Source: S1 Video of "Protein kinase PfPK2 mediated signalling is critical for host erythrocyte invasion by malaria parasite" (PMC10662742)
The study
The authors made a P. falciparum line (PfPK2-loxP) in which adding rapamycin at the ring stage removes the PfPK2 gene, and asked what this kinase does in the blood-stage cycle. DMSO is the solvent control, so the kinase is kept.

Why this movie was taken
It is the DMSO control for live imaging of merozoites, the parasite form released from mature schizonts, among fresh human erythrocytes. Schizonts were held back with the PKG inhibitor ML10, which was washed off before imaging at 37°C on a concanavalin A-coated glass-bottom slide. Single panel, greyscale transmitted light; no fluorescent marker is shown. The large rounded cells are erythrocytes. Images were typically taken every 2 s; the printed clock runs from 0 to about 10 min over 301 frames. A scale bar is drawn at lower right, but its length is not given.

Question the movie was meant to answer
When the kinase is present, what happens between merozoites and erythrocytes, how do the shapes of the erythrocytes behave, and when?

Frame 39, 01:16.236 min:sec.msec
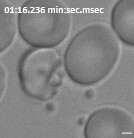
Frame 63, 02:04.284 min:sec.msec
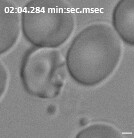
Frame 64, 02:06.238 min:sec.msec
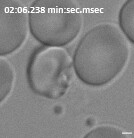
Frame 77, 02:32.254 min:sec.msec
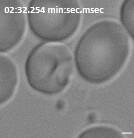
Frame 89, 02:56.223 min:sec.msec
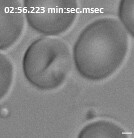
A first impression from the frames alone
The host settles into a one-sided cup with a fold that lasts about nine minutes. Seen: the crease forms by 46-50 s on the side where the merozoite rested at 12 s. It becomes one slit by 2:32-4:06 and an off-centre hollow on the same line at 9:30. Small lumps and broad shading disappear early, but this fold stays. Established: the post-invasion shape is usually described as a crenated echinocyte that recovers over minutes. Inference: the end state looks more like a cup (stomatocyte-like) with a permanent local weakness. This could mark entry-site damage to the membrane skeleton, a membrane area imbalance, or a parasite pinning the fold. The fold axis hardly rotates, so attachment to the concanavalin A glass could also hold it.

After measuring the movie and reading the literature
Invaded red cell keeps one fold beside parasite
In the one control red blood cell filmed, a fold appeared about 44 seconds into the movie on the side touched by malaria parasites, and a one-sided hollow was still there when filming stopped at 10 minutes, which is too early to call it permanent.

The test that matters most cannot be run: there is one control movie with one affected cell, no uncoated glass, no membrane label, and no frame after 10:00. What follows describes 1 of 1 cell, not invaded cells in general.

After a malaria merozoite enters, the host red cell usually crenates and regains its disc shape in 5-10 minutes (PMC4344246). Here the left central erythrocyte also folds. Valley depth stays between -3 and -8 grey levels up to frame 22, then steps to -9, -15 and -17 at frames 23-25 (44-48 s), while its neighbour does not change. It is -24 at frames 101-124 and -11 at the end, against -1 to -4 in the neighbour. The direction drifts by about 16 degrees outside the defocused stretch. A ring-like parasite lies beside it at 9:30.

Some measurements are weaker. This cell had a shallow valley before onset. Frames 172-284 are out of focus, and the neighbour looks hollow too. Rim asymmetry separates the two cells there, but changes sign in other focal states, so I do not rely on it.

Two points in the first reading change. The fold starts before the lumps, so it is not their residue. And it is not shown to be permanent: about nine minutes lies at the edge of published P. falciparum echinocytosis, 313-576 s (PMC3515438).

The cause is untested. A second merozoite meets the lower rim at frame 18, ten seconds before the fold. Two settled merozoites nearby barely move, whereas this one shifts by some 16 pixels and then keeps its place relative to the moving cell at frames 20-23. That favours attachment or entry over the cell sliding across a fixed object. Another merozoite was drifting freely at that time, however, and tracking fails at frame 24. So the entry site is uncertain, and damage or pinning there is unsupported. I favour a local, temporary deformation by one or both merozoites (about 65%). Neighbour contact and adhesion remain possible.

The three other movies, all kinase-depleted, give 0 of 3 repeats. One S4 cell crenates and becomes smooth without a fold; an S3 cell keeps an edge notch at its merozoite; an S2 cell is cup-shaped throughout without a visible parasite.

The source paper prints this cell at 4:18, hollow visible, labelled 'Recovery'; its text does not describe the fold. What is left as new is a single observed shape. It needs many cells, with labelled entry points, filmed for longer.

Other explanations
1. Which merozoite? The test was run. A second merozoite is at (53,95) outside the rim in frames 15-17, (48,92) at 18, (49,86) at 20, (46,79) at 23. Two merozoites settled nearby stay within a few px over those frames (about (88,94) and (81,124)), so the cell did not merely slide over one fixed to the glass. In frames 20-23 the spot keeps its place relative to the cell, (8,8) to (8,6), while the cell centre moves from y=78 to 73. It moves with the cell, and the fold follows first rim contact by about 10 s. AGAINST: another unattached merozoite moved freely in the same seconds, (36,123) to (50,106), so drift is not excluded; tracking of the dark spot fails at frame 24 (-3.6); only one clear ring at 286-289. Entry by the second merozoite is not shown.

2. Neighbour contact or concanavalin A holds the deformation (about 15%). FOR: the open side faces the neighbour (-4 to -17 deg, nearly constant spacing); coated glass; little rotation. AGAINST: both existed before 44 s without the fold. Uncoated glass could not be tested.

3. Lasting skeleton damage or parasite pinning at the entry site (about 10%). FOR: ring beside fold. AGAINST: one hardly rotating cell cannot test it; entry point uncertain.

4. Focus artefact or pre-existing fold (about 3%). FOR: shallow earlier valley in this cell. AGAINST: step at 23-25 without a change in the neighbour; present in several focal states.

Other or unknown: about 7%.

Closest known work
Nearest: PMC4344246 (opened in passages): P. falciparum invasion films; echinocytosis starts 31-38 s after entry and the cell returns to biconcave in 5-10 min. Same: delayed disturbance, slow recovery. Left as new: a single one-sided fold, starting before the lumps and outlasting them, in one cell.

PMC3515438 (opened in passages): echinocytosis 313-576 s (median 426 s), then shape normalised. Same: duration. Differs: spikes.

PMC8206130 (opened): 3D invasion; area loss, reduced volume rise, single and double invasions of one cell. Differs: no lasting fold in the passages read.

PMC8184214 (opened in passages): P. falciparum invasion phases, echinocytosis as transient shrinkage; no fold in the passages returned.

PMC6148197 (opened in passages): Babesia divergens; deep folds and cells folding on themselves during attack and invasion. Differs: species; during entry.

PMC11189555 (opened in passages): merozoite becomes an amoeboid ring in minutes; supports the ring only.

PMC9712106, PMC6033891 (opened in passages): no lasting fold in what was read.

PMC11854928 (not opened, abstract): saponin echino-to-stomatocyte change.

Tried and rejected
Dark centre in frames 172-284 as proof of a cup: rejected, the neighbour shows it too.

Rim asymmetry as a general fold marker: rejected, its sign changes with focus.

Parasite azimuth as evidence of pinning: values 15-56 deg, and the search was restricted to the lower-right side.

My earlier statement that the cell may simply have slid over a merozoite on the glass: weakened by a check for a stationary one; drift remains possible.

Fold as a residue of crenation: rejected, it comes first.

Cup as specific to invasion: rejected by S2.

Fold aligned with entry as a statistic: n = 1 and the neighbour lies on the same side.

